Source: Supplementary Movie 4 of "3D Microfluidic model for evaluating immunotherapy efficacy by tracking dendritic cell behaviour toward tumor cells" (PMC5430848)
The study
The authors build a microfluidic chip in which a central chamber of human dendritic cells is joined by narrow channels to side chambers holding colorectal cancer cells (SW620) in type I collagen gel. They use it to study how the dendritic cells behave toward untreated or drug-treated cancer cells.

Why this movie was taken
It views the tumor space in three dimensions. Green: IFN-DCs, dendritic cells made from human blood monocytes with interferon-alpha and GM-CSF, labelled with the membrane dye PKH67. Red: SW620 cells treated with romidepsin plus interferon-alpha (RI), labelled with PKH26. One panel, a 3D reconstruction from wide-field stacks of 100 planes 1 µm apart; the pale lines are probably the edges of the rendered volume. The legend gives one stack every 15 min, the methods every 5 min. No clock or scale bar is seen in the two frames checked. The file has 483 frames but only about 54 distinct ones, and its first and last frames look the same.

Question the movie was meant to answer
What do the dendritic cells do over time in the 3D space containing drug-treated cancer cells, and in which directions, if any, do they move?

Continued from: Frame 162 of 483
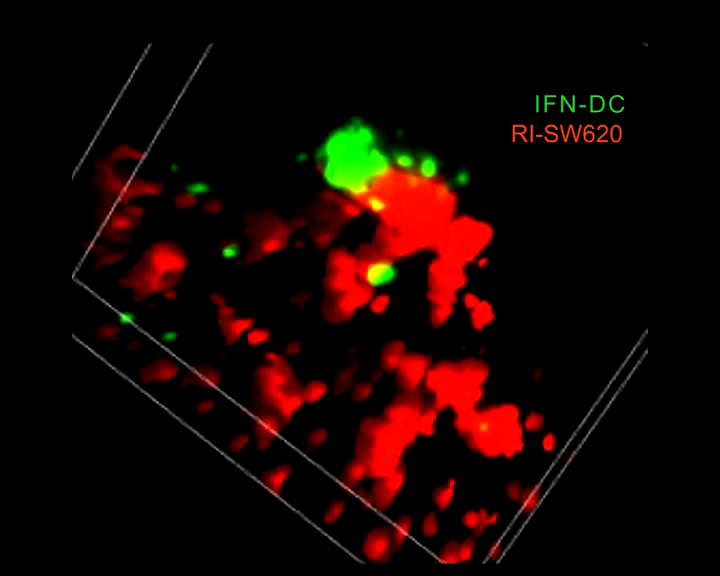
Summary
Human IFN-DCs crawl and change shape in type I collagen while the treated SW620 cells stay fixed. In other work, interferon-alpha increases romidepsin-induced HMGB1 release by SW620 cells (PMC5041985); no such signal is visible here. One run spans 16 stacks (frames 1–161), about 75 min at 5 min per stack or 3.75 h at 15 min, then restarts at frame 162; the file shows it three times.

A large IFN-DC mass borders the main tumor aggregate from the start and stays there, though its outline varies partly with brightness. Scattered IFN-DCs mostly make moves under a cell width per stack and often reverse. One IFN-DC overlaps a clump, carries both dyes most fully near frame 63 (about 30 min or 1.5 h), and pulls off a stationary tumor body between frames 92 and 113. It keeps weak PKH26 for about two stacks, then loses it. By frame 142 (about 70 min or 3.5 h) it has entered open gel, where it slows. This fits amoeboid stop-and-go crawling. PKH26 fluctuates and declines across the whole field, so dimming does not show tumor cell death.

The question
The movie answers this partly. IFN-DCs move, change shape, approach or overlap tumor bodies and leave again, but they share no sustained direction. The roaming cell makes one nearly straight three-step run past a small tumor body toward a larger clump (1–32), stalls short of it and backs off (42–71). The doubly labelled cell meets its clump (1–63), heads toward the large aggregate (71–113), then veers away (142–161); its net shift is about a sixth of its path. These paths favour local probing, but so few tracked cells cannot exclude weak chemotaxis. The large mass at the tumor border could reflect earlier recruitment, but its arrival is not shown. Engulfment is not demonstrated. Frame 162 is a restart, not a response. There is no untreated control, scale or certain interval.

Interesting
First, one IFN-DC seems to carry a little tumor dye off a body that stays behind. In the study's companion movie of phagocytosis, a small tumor body disappears after contact and the IFN-DC soon shows no clear PKH26, so loss of dye alone does not exclude uptake; the persistence of the body here does argue against swallowing it whole. A nibble, as in trogocytosis, or an adhering fragment is possible. I am fairly confident that some dye moved with the cell, but not that it was inside. Confocal imaging with a pH-sensitive tumor label, with and without actin inhibition, would test this.

Second, scattered IFN-DCs differ in mobility: one roams while its nearest neighbour barely shifts, and that neighbour carries weak PKH26 from the start with no tumor cell beside it. In other work, antigen capture slows immature dendritic cells (PMC4491822), so it may have fed earlier; it may also be a fragment, or differ in viability or local collagen. I am confident of the difference, not its cause. Tracking many cells with nuclear, viability and CCR7 or CD83 labels, alongside collagen imaging, would help.

Third, the IFN-DC mass, and a small IFN-DC body on the same border, stay put while single cells wander. Cell adhesion, local retention signals or initial seeding could explain it. I am confident that they persist, but not that the mass is a tumor-induced cluster. Imaging from loading, with untreated tumor and tumor-free controls plus chemokine or formyl-peptide receptor blockade, would distinguish these.

